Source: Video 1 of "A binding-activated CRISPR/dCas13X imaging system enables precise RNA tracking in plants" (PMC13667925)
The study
The authors build a reporter for unmodified plant mRNAs. A guide RNA directs dCas13X carrying a SunTag array to the chosen mRNA; a GFP-tagged antibody fragment (GFP–cpScFv–cPIL) binds the array. The fragment carries a degron, intended to have unbound GFP destroyed and so lower background. They apply it to FLOWERING LOCUS T (FT) mRNA.

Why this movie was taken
It is part of the live imaging of FT mRNA in leaf-type epidermal cells with an otherwise wild-type background. The text describes transgenic lines, probably Arabidopsis thaliana, but the species and organ are not stated for this movie. Green: GFP reporter, whose puncta are read as FT mRNA. Blue: PDCB1–BFP, a plasmodesmata marker. Single merged panel, spinning-disk confocal; the printed clock (h:min:s) runs from 00:00:00 to 00:01:39, about 3 s per frame over 34 frames. No scale bar is visible in the frames.

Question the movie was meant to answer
Where are the green FT mRNA signals relative to the blue plasmodesmata marker, and how, if at all, do they move over time?

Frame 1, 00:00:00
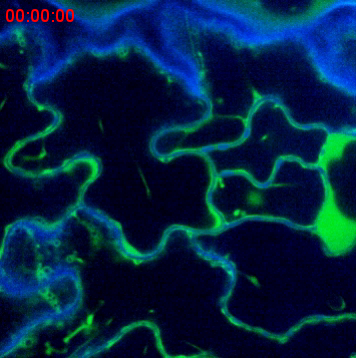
Leaf-type epidermal pavement cells interlock through lobed walls, and in each a large vacuole presses the cytoplasm into a thin layer against the wall. Transvacuolar strands cross that space, and in plant cells actomyosin streaming normally carries organelles and RNA–protein particles through both. Plasmodesmata, membrane-lined channels through shared walls, connect neighbouring cytoplasms; PDCB1 binds the callose around their necks [PMC4001042]. The experiment asks whether FT mRNA, reported by GFP recruited to guide-directed dCas13X–SunTag, lies at these channels, and whether it lingers, moves along the cortex or crosses.

At the start, the GFP reporter mostly outlines cytoplasm: paired cortical layers flank the walls, with thin strands and wedges where strands meet the cortex. Either unbound fragment has escaped degradation, or GFP sits on SunTag arrays whose dCas13X holds no FT mRNA, which the degron probably would not remove; this diffuse signal cannot be read as FT mRNA. Compact bodies near the cortex are candidate RNA particles, but could be cytoplasmic pockets or organelles; small rings in one cell suggest cytoplasm around organelles that exclude GFP. One cell is filled far more brightly, perhaps a stomatal-lineage cell with dense cytoplasm or higher expression. PDCB1–BFP runs along the walls with short enriched stretches, plausible plasmodesmal clusters; its broad sheets are probably walls cut obliquely. Cortical GFP borders these stretches everywhere, so proximity alone shows no targeting.

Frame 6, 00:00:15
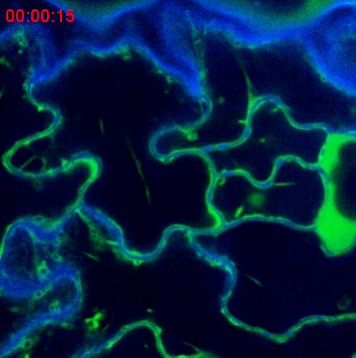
The pavement cells are remodelling their cytoplasm within seconds while the walls and enriched PDCB1–BFP stretches hold still, so the GFP changes are intracellular movement rather than lateral specimen drift. In one narrow lobe, the long strand across its mouth parts by 6 s, leaving a stub on one cortex, while a separate faint strand nearer the tip strengthens and shifts slightly away from the tip. By 15 s that strand is gone from view, and a small ring that has drifted toward the tip meets the cortex at its upper foot as a ring-bearing clump. Farther along the same cell, a cortical wedge is drawn into a longer strand. Actomyosin pulling on strands and organelles is the likely driver.

Several candidate RNA bodies now look less like discrete particles. The large one in the lower cell goes from an elongated rod to a branched form, then a compact cluster; near another wall, a paired body becomes a rod; at a wall junction between small cells, a hooked body shows as a ring at 9 s and a hook again by 12 s. Deforming cytoplasmic pockets or strand junctions fit better, though embedded RNA remains possible. Another ring travels to the cortex by 9 s and is not separately visible by 12 s; it may have merged with the cortex or moved out of plane. No GFP body visibly crosses a wall at PDCB1.

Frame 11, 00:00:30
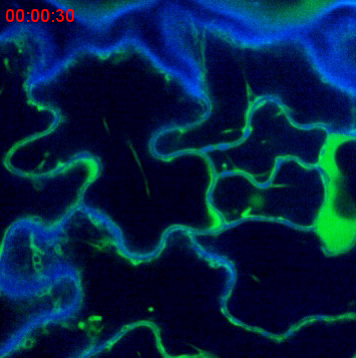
Streaming keeps redistributing cytoplasm along strands and cortex while the PDCB1–BFP stretches stay put. In the lobed cell, the stub beside an enriched PDCB1 stretch lengthens into the vacuole by 27–30 s, brightest away from the wall, as a nub grows on the small neighbouring cell's side of the same stretch; nearby, a solid wedge opens into a fork. In that small neighbour, a new strand spans a wall recess. The ring-bearing clump is gone from the narrow lobe by 27 s, and rings elsewhere line up as a chain, consistent with organelles carried on a strand.

Near the junction between the two small cells, a ring fades by 18 s, while a bump appears on the opposite side of the wall, directly on an enriched PDCB1 stretch. It lengthens into a stub and rounds into a compact body standing off the wall by 30 s. This is not evidence of crossing: no body is seen within the wall, the ring is probably too large for a plasmodesma, and a faint strand already meets that cortex nearby. The body is nevertheless an RNA-particle candidate arising beside the channels, though cytoplasm gathered at a strand tip would look alike.

The lower cell's cluster separates into bodies, while a nearby dot brightens and stays compact. That dot lies away from PDCB1 and could be a strand seen end-on.

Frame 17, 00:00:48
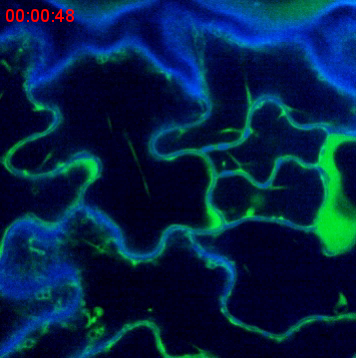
Cytoplasm keeps flowing through short-lived strands while the enriched PDCB1–BFP stretches hold position. Beside one stretch, a strand reaches the cortex by 36–39 s and briefly lines up with a stub in the neighbouring cell, then changes shape by 48 s. This is probably two cytoplasms meeting the same wall from opposite sides: no separate GFP body is seen entering the wall or emerging, though resolution and 3 s sampling could miss small RNA complexes. The strand across the wall recess swings out of the recess by 36–39 s and dwindles to a faint stub by 48 s, while an oblique one strengthens nearby.

The lower cell's cluster opens into rings by 33–36 s, then partly compacts and branches, supporting cytoplasm around GFP-excluding organelles over a large RNA granule. Its neighbouring dot dims by 36 s, probably leaving focus, so it is now a weaker RNA candidate. The compact body that arose on the PDCB1 stretch in the small pavement cell stays detached and creeps only slightly farther from that wall; it could be a tethered RNA particle or a strand seen end-on. In the bright cell, a dim veil of cytoplasm spreads over the lower part of the vacuole, probably as the tonoplast shifts through the focal plane.

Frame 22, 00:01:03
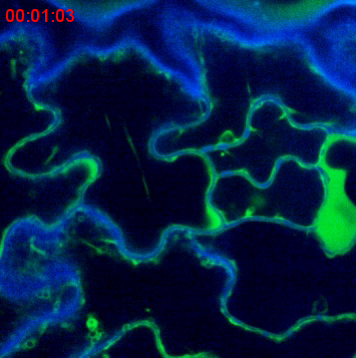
The pavement cells keep reshaping the cytoplasm against their vacuoles while the PDCB1–BFP stretches stay fixed. In the lobed cell, a strand next to one stretch arches by 51 s, hooks by 54 s and then closes into a loop against the cortex by 57–63 s. It could be cytoplasm around an organelle or a small tonoplast fold, and proximity is not evidence of RNA docking.

Across that same wall, the compact dot I called nearly stationary moves toward the stretch, mostly between 48 and 57 s, then slows with a narrow gap still before the cortex. Having arisen beside the PDCB1 stretch on the opposite wall of the small cell, it has now covered about 40% of the distance between the two walls since 30 s. The oblique strand beside it fades meanwhile, so the dot may be a particle carried by a retracting strand, or the strand's own cross-section. It remains the best FT RNA candidate here, but it does not visibly enter the wall.

In the bright cell, cytoplasm fills much of the lower vacuolar lobe between 51 and 63 s and stands out as a ridge into the vacuole, as the layer beside the upper lobe thins by nearly half; probably the tonoplast is remodelling. The lower cell's cluster again resolves into rings, favouring organelles.

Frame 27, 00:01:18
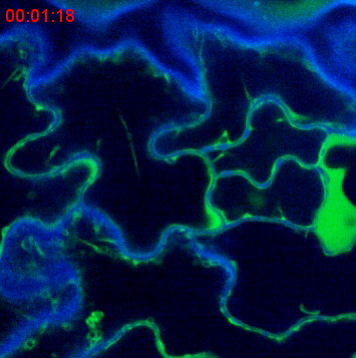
The pavement cells keep drawing cytoplasm into strands and collapsing it again, and this weakens the best FT RNA candidate. The compact dot stays just short of the PDCB1–BFP stretch through 72 s; by 75 s an oblique strand runs through its position toward the adjoining wall and persists at 78 s. The dot was therefore probably a strand cut end-on that tilted into the focal plane, though an RNA particle within that strand cannot be excluded. It is not seen entering the wall.

Across that wall, the cortical loop narrows and becomes a pointed tent by 75–78 s, as expected for a thin cytoplasmic fold under tension. In the large cell below, a faint ring sharpens by 69 s, then opens into a hook against the cortex by 75–78 s, favouring a cytoplasmic sheet around a tonoplast fold over a solid granule. Along the small cell's lower wall, one body flattens while a neighbouring bump is drawn into a thin strand, probably by actomyosin. The PDCB1 stretches stay fixed.

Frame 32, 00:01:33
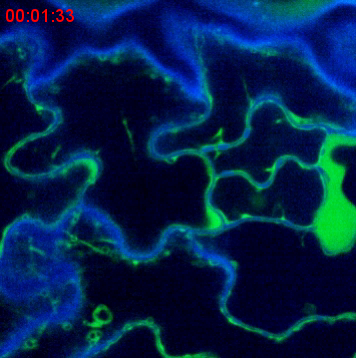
The pavement cells keep exchanging cytoplasm between cortex and strands, while the PDCB1–BFP stretches stay fixed. Beside one stretch on the wall between the two small cells, a cortical bump appears by 81 s, becomes a wedge by 84 s and a stub reaching into the vacuole by 93 s. This is probably a new strand pulled out by actomyosin; it extends away from the wall, so it gives no sign of RNA entering a channel.

The former best FT RNA candidate alternates again: its strand shortens to a compact body by 84 s, then is oblique and forked at the cortex by 90–93 s. This strengthens the moving-strand reading. Its foot now faces the foot of the lobed cell's tent across the wall, at the gap between two PDCB1 stretches. This is the closest the movie comes to a continuous path between cells, but GFP along the wall line there is no higher than at the start, so it is probably two strands anchored opposite each other.

In the lower cell, the ring chain becomes a rod by 90 s and a much larger open ring by 93 s, perhaps cytoplasm around a tonoplast fold, so organelles alone may not explain that cluster. The bright cell's layer beside its upper vacuolar lobe thickens again, reversing the earlier thinning.

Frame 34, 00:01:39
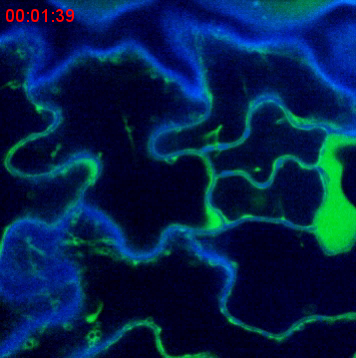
The pavement cells keep pulling and collapsing cytoplasmic strands, and one now shows how a punctum can arise without a discrete RNA granule being resolved. Between the two small cells, the stub loses its link to the cortex beside the PDCB1–BFP stretch by 96 s; a bulb in the vacuole is instead tied by a thin strand to the opposite flank of the wall recess, and by 99 s only a compact dot remains, clear of the wall. The strand probably detached or tilted across the recess, then thinned or left focus. In other Arabidopsis cells, plain soluble GFP also collects at strand tips [PMC4411111]. An FT RNA particle inside the dot remains possible, but the motion is away from the PDCB1 stretch.

In the lower cell, the large ring breaks into an arc by 96 s and a tailed body by 99 s, favouring a deformable cytoplasmic sheet around a tonoplast fold; the small rings beneath persist, as expected of organelles. The bright cell's cytoplasmic ridge between vacuolar lobes flattens.

Throughout the movie, GFP moves rapidly while the PDCB1 stretches stay fixed. One cortical fold in the lobed cell stays anchored beside a stretch from about 57 s to the end, but it keeps changing shape like cytoplasm; no discrete particle is seen to dock or cross, and diffuse GFP prevents assigning these bodies to FT RNA.

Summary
Each pavement cell holds a thin, mobile layer of cytoplasm between its wall and a large vacuole, with strands crossing the vacuole. The reporter should mark FT mRNA by recruiting GFP to guide-directed dCas13X–SunTag, but here GFP fills cytoplasm generally: unbound fragment may remain, or GFP may sit on arrays that hold no FT mRNA. Throughout 0–99 s, the cells pull out, bend and collapse strands, probably through actomyosin, while the PDCB1–BFP-rich wall stretches stay fixed. In the lower cell, a rod becomes a cluster by 15 s, rings by 33–36 s and again by 63 s, and a tailed body above persistent small rings by 99 s, suggesting organelles and folded cytoplasm. In a small cell, a bump on one PDCB1 stretch (18 s) rounds into a free compact dot (30 s) that moves toward a second stretch on the opposite wall, mostly at 48–57 s; a strand occupies its place by 75–78 s. Beside another stretch, a stub grows from 81 s, loses that wall by 96 s and is a dot in the vacuole at 99 s. In the bright cell, cytoplasm fills the lower vacuolar lobe and forms a ridge by 57–63 s, which flattens by 99 s.

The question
The movie answers this partly. It shows where the GFP and PDCB1–BFP lie and that the GFP moves, but not that the moving bodies are FT mRNA. Cortical GFP flanks the marked walls from 0 s, so its closeness to plasmodesmata is expected of any cytoplasmic protein. Bodies form, leave and approach at PDCB1 stretches (18–30, 48–63, 81–99 s), and one cortical fold stays beside a stretch from about 57 s. Strands twice meet a wall from both sides (36–39 s beside a stretch, 90–93 s in a gap between stretches). At the second meeting, GFP on the wall line is no higher than at the start. No discrete body visibly enters a wall or emerges opposite. Small complexes crossing between frames, outside the plane or below resolution cannot be excluded; the images at 3, 45 and 87 s repeat the ones before, and focus creeps slowly. PDCB1 overexpression is itself known to raise callose and reduce movement between cells [PMC4001042], so the marker could restrict transport. The movie neither demonstrates nor rules out FT mRNA transport through plasmodesmata.

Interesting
1. Strands and dots interconvert (18–30, 72–78 and 93–99 s). Some apparent RNA puncta may be strand tips or strands cut in cross-section; soluble GFP alone can label strand tips [PMC4411111]. I am fairly confident for the second, less so for the others. Fast volumetric imaging with free cytosolic RFP and a non-targeting guide would test this; RNA particles should exceed the RFP signal and depend on the FT guide.

2. The lower cell's large ring opens into an arc and tail (93–99 s), while small rings persist. The first may be a vacuolar bulb, a tonoplast fold known to enclose cytoplasm [PMC4411111], the others organelles; moderate confidence. Tonoplast and organelle markers would separate them, and latrunculin B would test whether actin drives the changes.

3. One cell stays far brighter than its neighbours while its vacuolar lobes reshape. It may express more reporter, contain thicker cytoplasm or be symplastically isolated, as mature guard cells usually are in seed plants [PMC9917297]; low confidence. A cell-identity marker, ratio to cytosolic RFP and photoactivated GFP movement would distinguish these.

